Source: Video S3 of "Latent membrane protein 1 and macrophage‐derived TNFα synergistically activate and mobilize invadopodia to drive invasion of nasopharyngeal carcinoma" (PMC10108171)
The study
The authors grow Epstein-Barr virus (EBV)-positive and -negative human nasopharyngeal carcinoma cells on fluorescent FITC-gelatin and test how macrophage products and viral proteins affect invadopodia, actin-rich membrane protrusions that digest matrix.

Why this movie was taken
It maps where gelatin is digested over time by EBV-positive NPC43 cells treated with the cytokine TNFα (10 ng/ml in the related figure). It is a processed map from live confocal imaging, rendered in Fiji, not raw fluorescence: the cells, actin and intact gelatin are not shown. Coloured pixels are digested gelatin areas, accumulated and stacked into one image; colour gives time (red 0 h, yellow 9 h, green 18 h; colour bar at the bottom). Black is the background. Single panel, with explanatory text at the right; no untreated control in this file. The number of cells and the frame interval are not stated, and no scale bar is visible in the frames.

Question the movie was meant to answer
Where, when and in what pattern is gelatin digested under TNFα-treated cells over 18 h?

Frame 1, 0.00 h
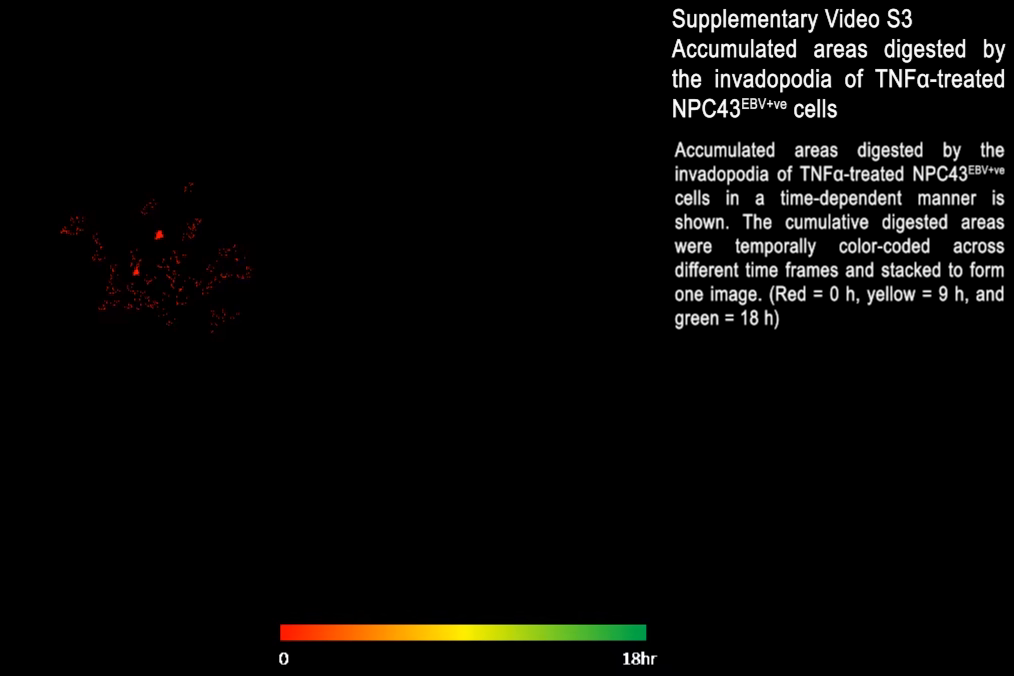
An EBV-positive NPC43 carcinoma cell sits on a thin film of FITC-gelatin, a stand-in for the matrix a tumour must breach, and dissolves it from below with invadopodia. In other carcinoma cells, Arp2/3 and cortactin build the actin core of each protrusion, Tks5 scaffolds it (PMC6991978), and the membrane protease MT1-MMP is needed for it to digest matrix (PMC10049710). Cut gelatin does not regrow, so each hole is a lasting record of where a protease-loaded tip has been. TNFα, a macrophage cytokine, probably acts through receptor signalling to NF-κB and Src-family kinases; the map asks where and when digestion follows under it, though alone, without an untreated cell, it cannot isolate TNFα's effect.

At 0 h, some matrix has already been digested. Dozens of tiny spots form loose clusters in one part of the field, with two larger solid patches. The companion live recording of this same field (Video S2) shows compact holes and actin dots under one well-spread cell at this time, so the spots are probably partly drawn edges of those holes, not one invadopodium each. The holes must predate the recording, so they probably reflect activity after plating. Dimmer neighbouring cells have no holes beneath them.

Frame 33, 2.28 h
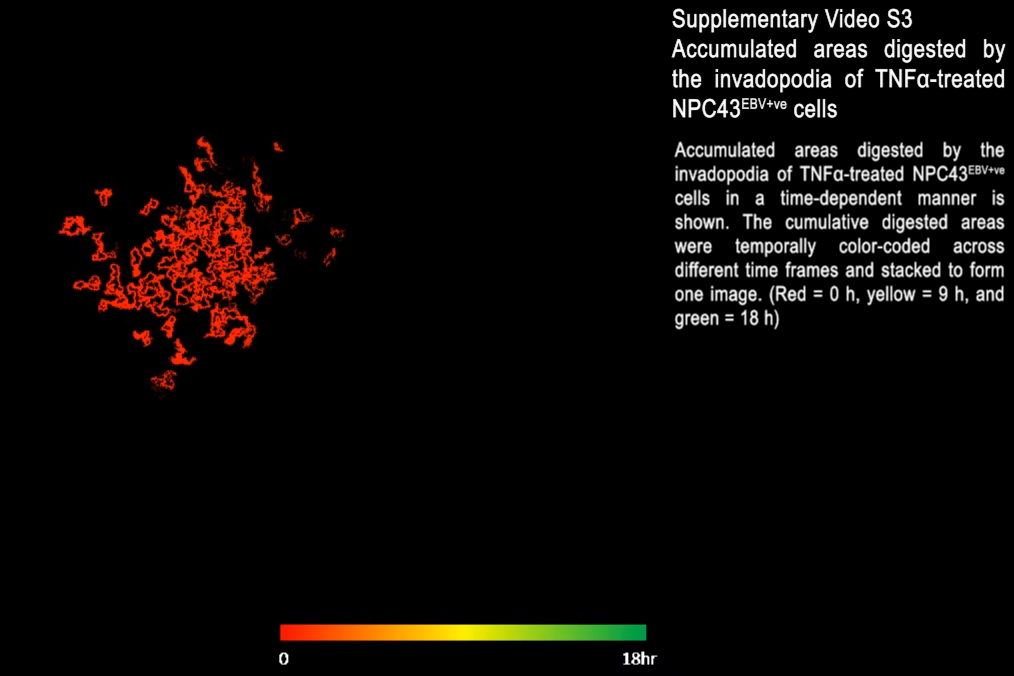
The cell is digesting gelatin quickly and mostly locally, under its own body. Within about 0.4 h the sparse marks become lines and closed loops, and these thicken and multiply into a dense central network by 2.28 h. The first part of this burst is exaggerated, because the map draws the edges of holes in gradually: in the companion recording (Video S2), hole area grows only about sixfold over the interval, far less than the mapped area. The loops are hole edges. The smallest enclose gelatin that is already gone, whereas most larger ones enclose gelatin that is still largely intact, so cells spare islands of matrix between neighbouring cuts.

From about 1 h, fainter marks appear beyond the network, especially on its right flank, and several strengthen into small loops. The intact gelatin between them and the main network argues against one smoothly spreading front of soluble protease. In Video S2 these marks lie beneath the same cell as it extends to the right, while by about 2 h its left margin has drawn back from the first islands. The cell therefore probably carries invadopodia to new contacts as it moves; neighbours touch it but the new cuts are not under them.

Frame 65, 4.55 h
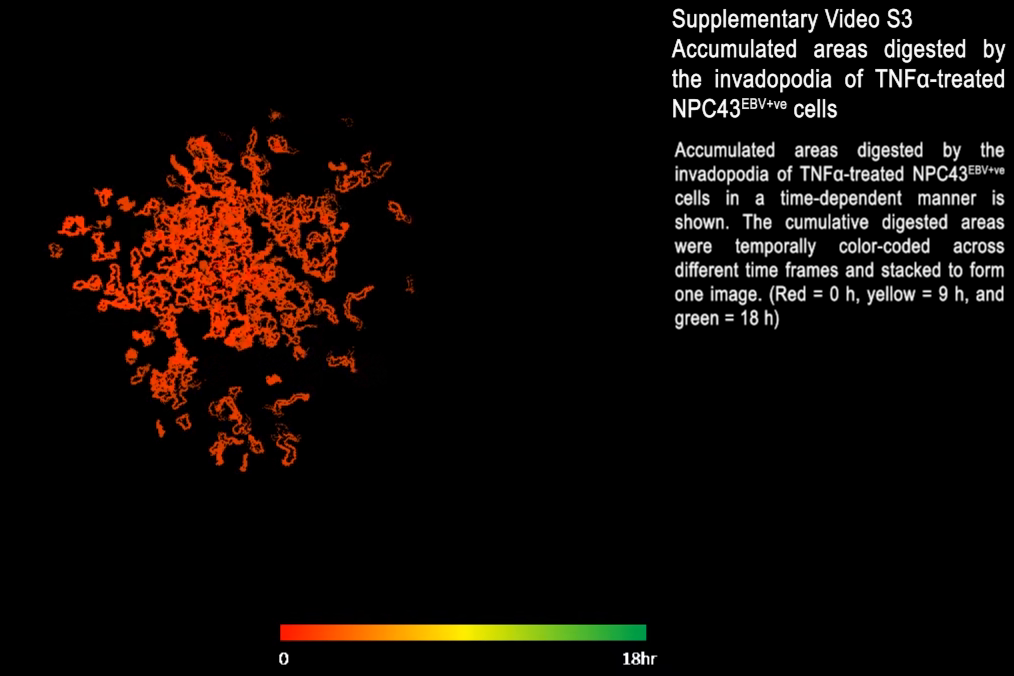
The cell is widening its digested territory fast, more than doubling the mapped area, and mainly on the sides it now covers. The loops on the right flank enlarge from about 2.6 h and have largely merged with the central network by 4.5 h, while the network's lower right edge also fills outward. Below it, faint isolated marks appear from about 2.6 to 3.4 h and strengthen into curved strips. To the right of the network, one thin track starts at about 3.1 h and lengthens steadily into a curve. In Video S4, a close-up of this same track, a single actin dot rides at its growing tip, so an invadopodium can travel sideways while it cuts rather than only disassemble and re-form nearby.

Many older islands on the left flank barely grow, although their holes remain. In Video S2 the digesting cell has withdrawn its left margin from most of these islands and spread to the right and downward, which explains the asymmetry: cutting needs the cell overhead. Older holes change hue along with new ones, so their first appearance, not hue, dates them here.

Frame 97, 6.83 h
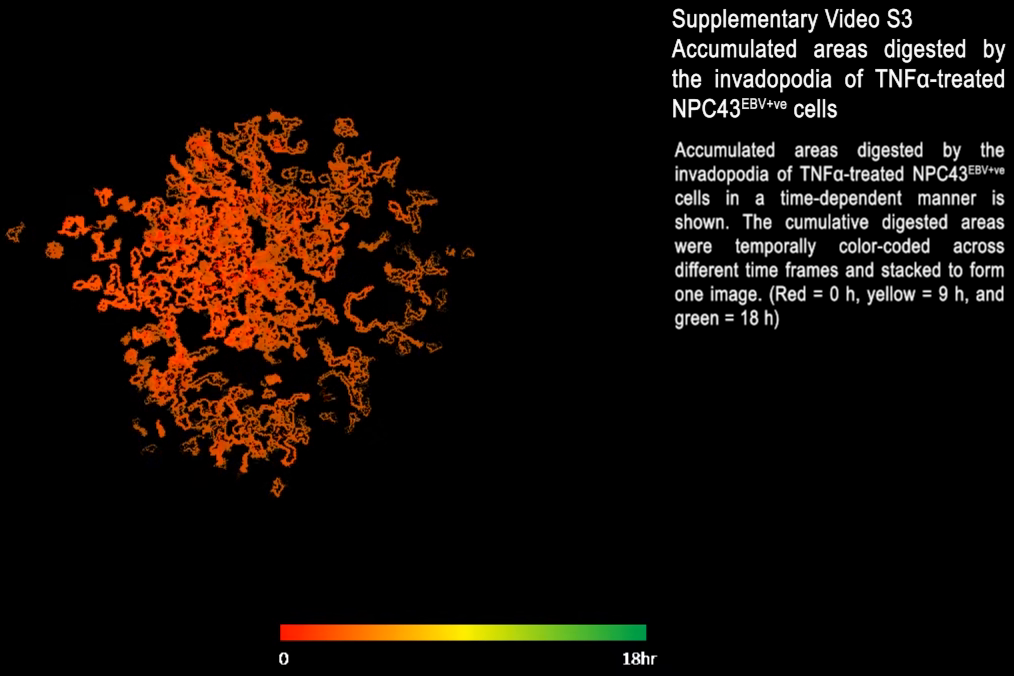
The cell is now digesting outward on several sides while finishing work on old ground. Below the network, separate strips branch and knit into a mesh, mostly by about 6 h. On the right, small marks seen from about 4.9 h grow into strips, and the curved track lengthens until it partly encloses undigested gelatin. The single actin dot seen at this track's tip in the close-up (Video S4) wanders beneath the cell's interior rather than along its margin, so the loop is the path of one moving invadopodium around spared gelatin.

Older central holes stay redder than the outer ones, so hue now helps date digestion. Later-hued material also thickens a central patch from about 5.7 h; in Video S2 an actin-rich part of the cell lies over the old centre at about 5.7 to 6.2 h, so MT1-MMP-bearing invadopodia probably still work there just before the cell draws away downward and to the right. The top edge also expands. A new site opens beyond the left flank near 6 h, where the companion recording shows a dimmer neighbouring cell passing over as the gelatin fades, so a second cell probably makes a small contribution. Most older left islands still barely grow.

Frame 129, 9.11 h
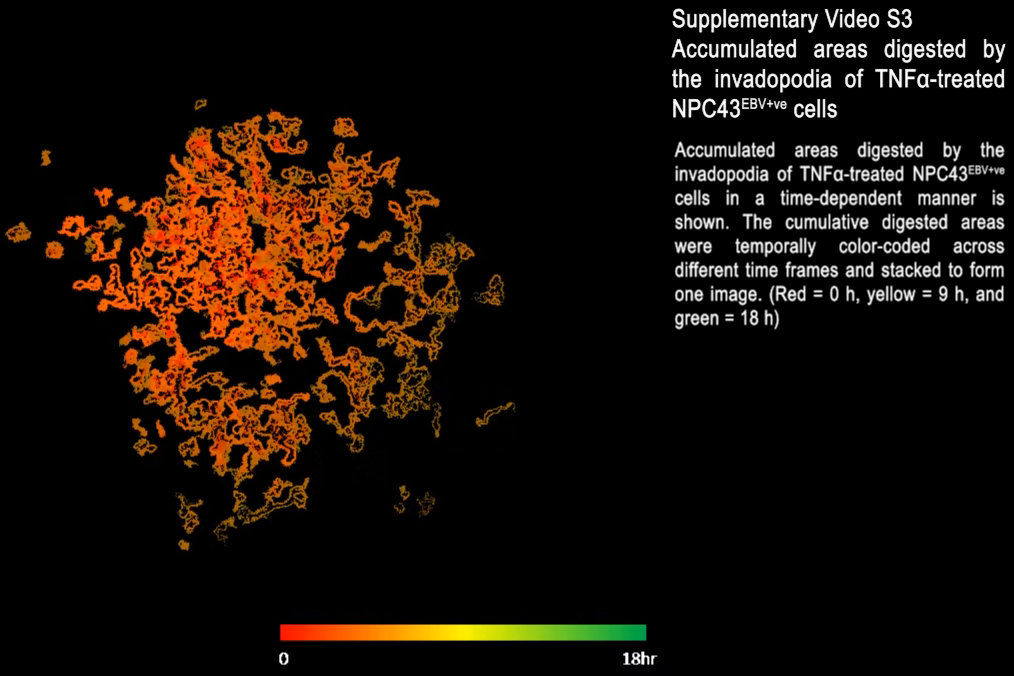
The cell now does most of its new cutting at the periphery, while the central network's outline barely changes, and overall digestion slows to well below its earlier pace. On the lower right, faint marks at about 7.6 h become a mesh by 9.1 h, narrowing the gap between the right flank and the lower cluster, and the right flank itself thickens and branches. Below, the spot beneath the main mesh gains neighbours and then a strip that lengthens leftward. Video S2 gives the reason for the quiet centre: the cell moves off it between about 6.8 and 8.3 h and now spreads to the lower right, so lost contact, more than exhausted gelatin, stops cutting there. The map draws new edges in gradually, so the fading-in of marks does not time invadopodium maturation.

Far to the lower right, sites open at 8 to 8.3 h under the same cell, and one grows into a strip. Detached sites also register at the upper left (about 7.2 h) and above the network (8 h), but the companion recording shows no cell there then and a slow gelatin loss that began earlier. These are probably shallow cuts crossing the detection threshold late. Large interior gaps of intact gelatin persist beside heavy digestion, again favouring contact-limited cutting.

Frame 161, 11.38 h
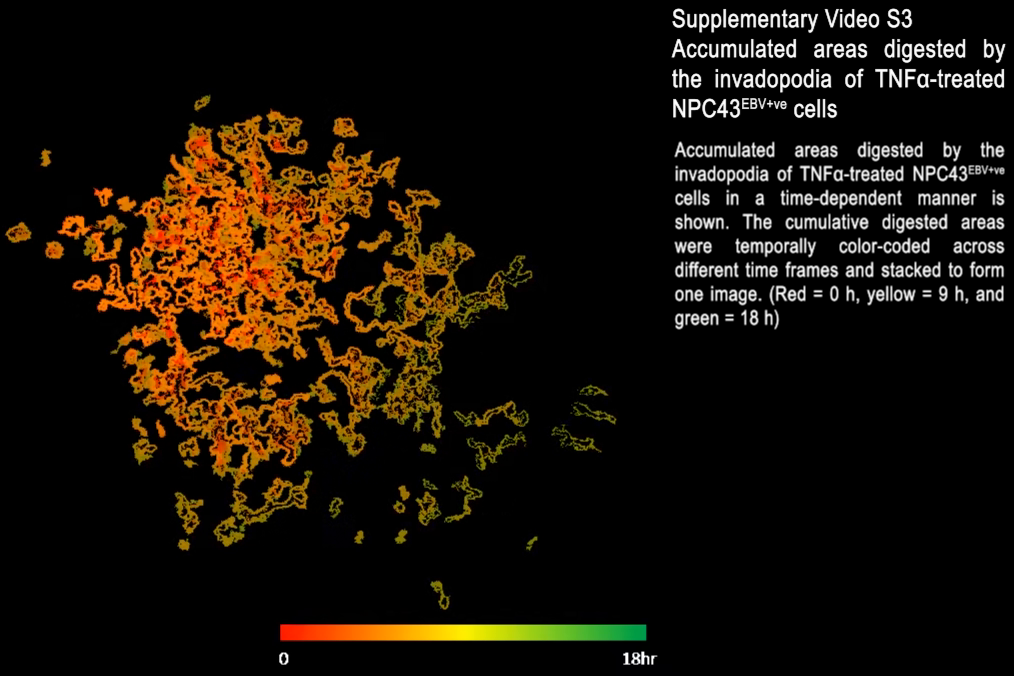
The cell is now carrying digestion well beyond the established network, mostly to the right and lower right, but at the slowest overall pace so far, less than half that of the 2.28 to 4.55 h interval. Near the lower right strip, faint marks at about 9.5 h become branching strips by 10.6 h; farther out, a trace at about 10 h gains several short, roughly parallel strips by 11.4 h. Video S2 shows one cell spread over these sites, with the outermost strips just behind its advancing margin. The strips themselves lengthen inward, their outer ends staying fixed, and in the close-up of this spot (Video S5) actin dots sit at the inner, growing tips. So invadopodia start near the leading edge and then travel back toward the cell body as they cut. Scattered spots below also register over intact gelatin, some staying small; the cell passes over them only briefly.

The right flank advances differently: its outlying island joins the mesh, and a new mark beyond it (about 9.9 h) lengthens into a connected branch. Later-hued material also fills in the flank's lower mesh, where the cell still lies, so outward cutting has not replaced local reworking. The left islands hardly change, as expected with the digesting cell gone.

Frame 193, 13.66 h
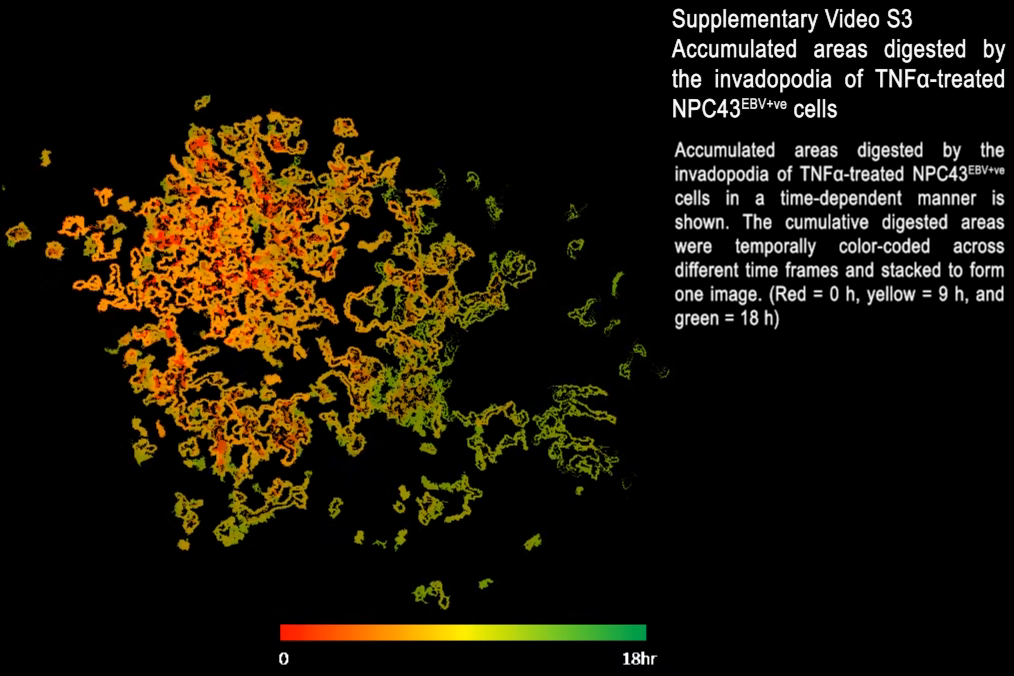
The cell is pushing digestion outward along a broad right-hand front, both by joining earlier cuts and by opening new ones over intact gelatin, still at a slow overall pace. At the lower right, the parallel strips gain cross-links and a downward extension from about 12.2 h, becoming a mesh, while nearer strips close around undigested gelatin. In the close-up of these strips (Video S5), the few actin dots at the inner tips become many and spread sideways, so the mesh comes from moving invadopodia that multiply and branch.

Beyond the right flank, two faint marks at about 12.2 h become small loops, and further sites appear above and farther out, mostly by 13.3 h. Their wide spacing and staggered starts look like several cells, but in Video S2 one large cell covers both the flank and the new sites, with actin dots scattered beneath it. It also reaches the edge of the field, so some cutting may be out of view.

The right flank's lower mesh also thickens with late-hued material under the same cell, while the left islands stay nearly static. Some of the lowest spots enlarge or gain neighbours although the labelled cell has left them. Their gelatin keeps fading slowly, probably as already cut fragments are lost or shallow cuts cross the threshold, though a thin, dim cell part cannot be excluded.

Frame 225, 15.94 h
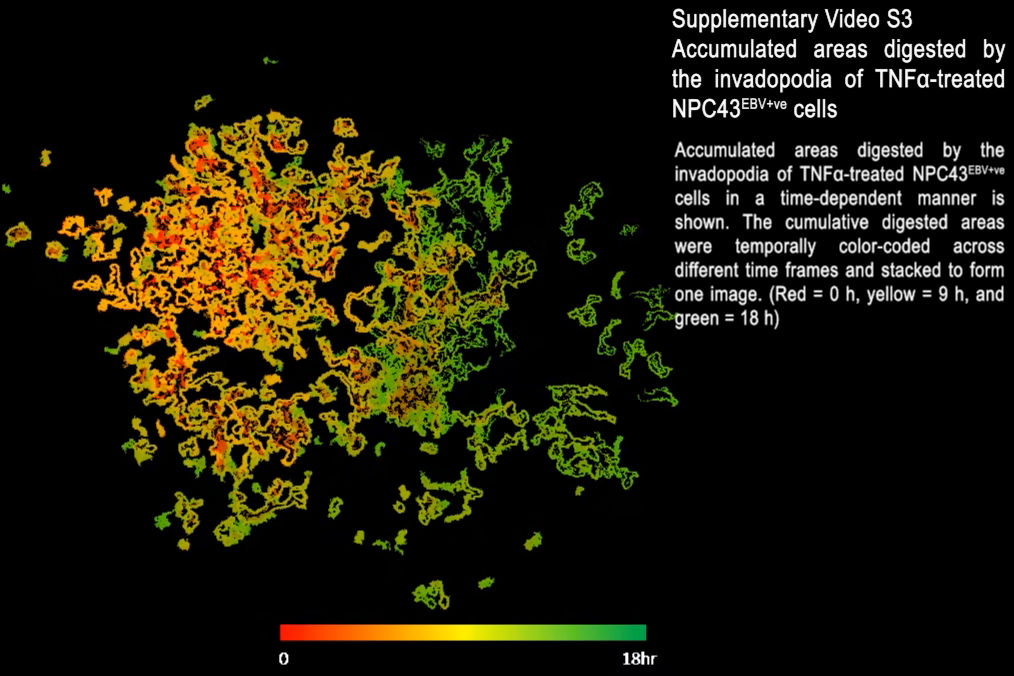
The cell is now cutting hardest along the whole right flank, where the digested zone widens and joins up instead of only seeding distant sites, and overall digestion speeds up by about half over the previous interval. The flank's lower mesh sends fine branches outward from about 14 h, which thicken and spread by 15.9 h. Above it, small separate marks lengthen and connect from about 14.8 h, then new fragments rapidly bridge them to the flank after 15.2 h. In Video S2 dozens of actin dots lie in clusters under the cell here at 15.5 h, so this many-point filling comes from numerous invadopodia working at once beneath one broad contact, with MT1-MMP probably resupplied to them.

Farther right, existing strips lengthen into hooks and loops, and new sites open, yet intact gelatin still isolates them. The companion recording shows these too lie under the same cell, near its far margin, so one cell cuts in two zones at once: a dense cluster under its body and scattered invadopodia near its edge. The lower right mesh slows to modest extension, and most left islands stay static, so local activity rises and falls as the cell shifts its contacts.

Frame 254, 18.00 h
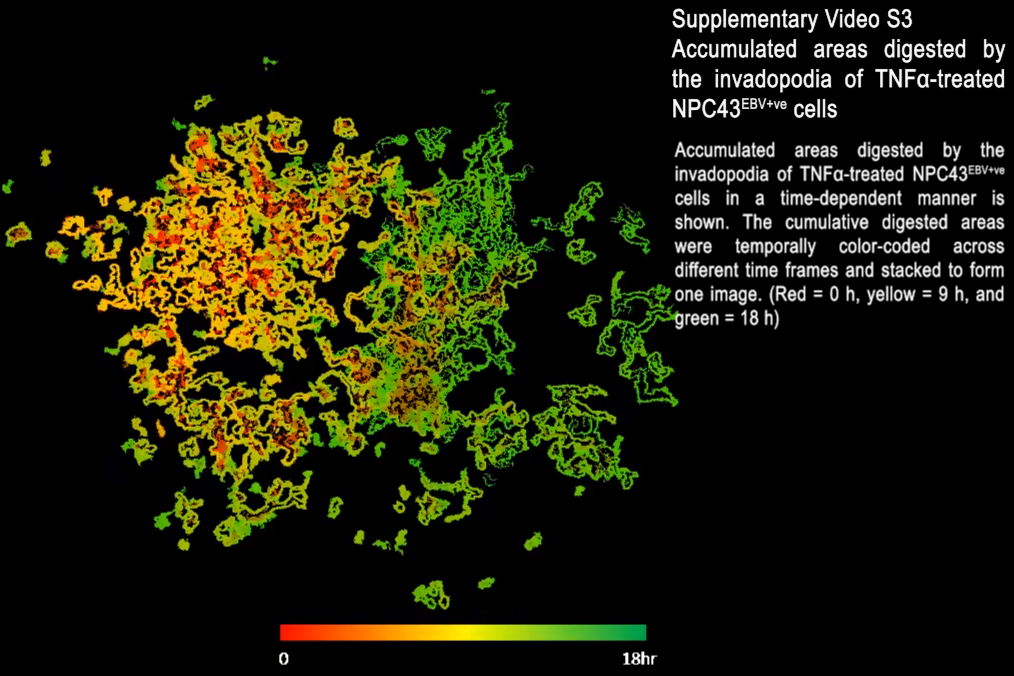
The cell is still digesting at 18 h, at its recovered pace and with no sign of a plateau, and it now fills in the right flank as well as extends it. The flank's upper part thickens into a dense mesh from about 16.3 h, sends a thin extension upward near 17.3 h, and puts out spurs that nearly reach an isolated loop by 18 h. In Video S2 a dense cluster of actin dots lies under this upper part at 16.5 h, beneath the same cell. Farther right, separate strips join into one branching track by about 16.9 h. Neighbours touch the cell by 18 h, one near the upward extension, but nearly all new cutting is under the original cell.

Within the lower right loops, fine new cuts appear from about 16.9 h. The companion recording shows that large loops mostly enclosed intact gelatin, so some of this was spared and then digested.

The left islands stay static. Overall, digestion is patchy, follows where one migrating cell makes contact, and shifts rightward as that cell leaves older ground. This map has no control, but Video S2 includes a vehicle-treated cell, which dissolves no detectable gelatin in 18 h. That supports a TNFα effect, though with only one example per condition.

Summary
An NPC43 cell dissolves the gelatin beneath it, and each cut stays in the map as a lasting record. In other carcinoma cells, actin-rich invadopodia carry MT1-MMP to contact points; the companion live recording of this same field (Video S2) shows the actin dots, while MT1-MMP is not shown. At 0 h, the cell has already cut loose clusters of small holes. By 2.28 h the map has a dense central network of hole edges, and by 4.55 h new sites surround it, especially on the right flank and below. Most new cutting is peripheral by 9.11 h, as the cell moves off the centre. Digestion then spreads mainly right and lower right, slowing from about 7 to 13 h and speeding up again from about 14 h, when the right flank fills in, its upper part thickening after 16.3 h. The left islands stay nearly static while cutting continues at 18 h. Video S2 attributes most of this to one migrating cell, with new invadopodia forming, travelling and branching wherever it makes contact.

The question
The movie answers this largely. Cutting starts in a central cluster (0 to 2.28 h), spreads to several sides (4.55 to 9.11 h), then concentrates on the right and lower right (13.66 to 18 h). The pattern is patchy: separate sites lengthen, branch and merge while gaps of intact gelatin persist. The map alone cannot say why, but Video S2 shows the digesting cell moving the same way. Lines mark hole edges: the smallest loops are digested inside, while most large ones enclose spared gelatin. Hue dates cuts imperfectly, because older holes changed hue during the movie, and new edges are drawn in gradually, so the first half hour looks more explosive than it was. Absolute area is unavailable without a scale bar. The map has no control; the vehicle-treated cell in Video S2 dissolved no detectable gelatin, which supports a TNFα effect but is one cell.

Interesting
First, one cell makes nearly all the holes while its dimmer neighbours on the same film make few or none. They may differ in TNFα response, viral gene expression or MT1-MMP level. I am fairly confident of the contrast in this field, not its cause. Imaging many cells over gelatin with receptor, LMP1 and MT1-MMP staining afterwards would test this.

Second, many cuts are tracks of travelling invadopodia. The curved track (about 3.1 to 6 h) has a single actin dot at its tip in Video S4, and the parallel strips (about 10 to 13 h) lengthen inward from the cell's leading side and then branch, as Video S5 shows. I am confident of the movement; what steers it is unknown. Tks5 and adhesion markers, with and without myosin or actin-assembly inhibitors, would test whether retrograde flow or cell traction drives it.

Third, a few outlying sites, such as those above and far below the network, darken slowly for hours after the labelled cell has left. Cut fragments may leave the film slowly, protease may remain, or a thin cell part may be too dim to see. I am moderately sure of the delay. Raw gelatin imaged with a membrane marker, and an MMP inhibitor added after the cell leaves, would separate these.

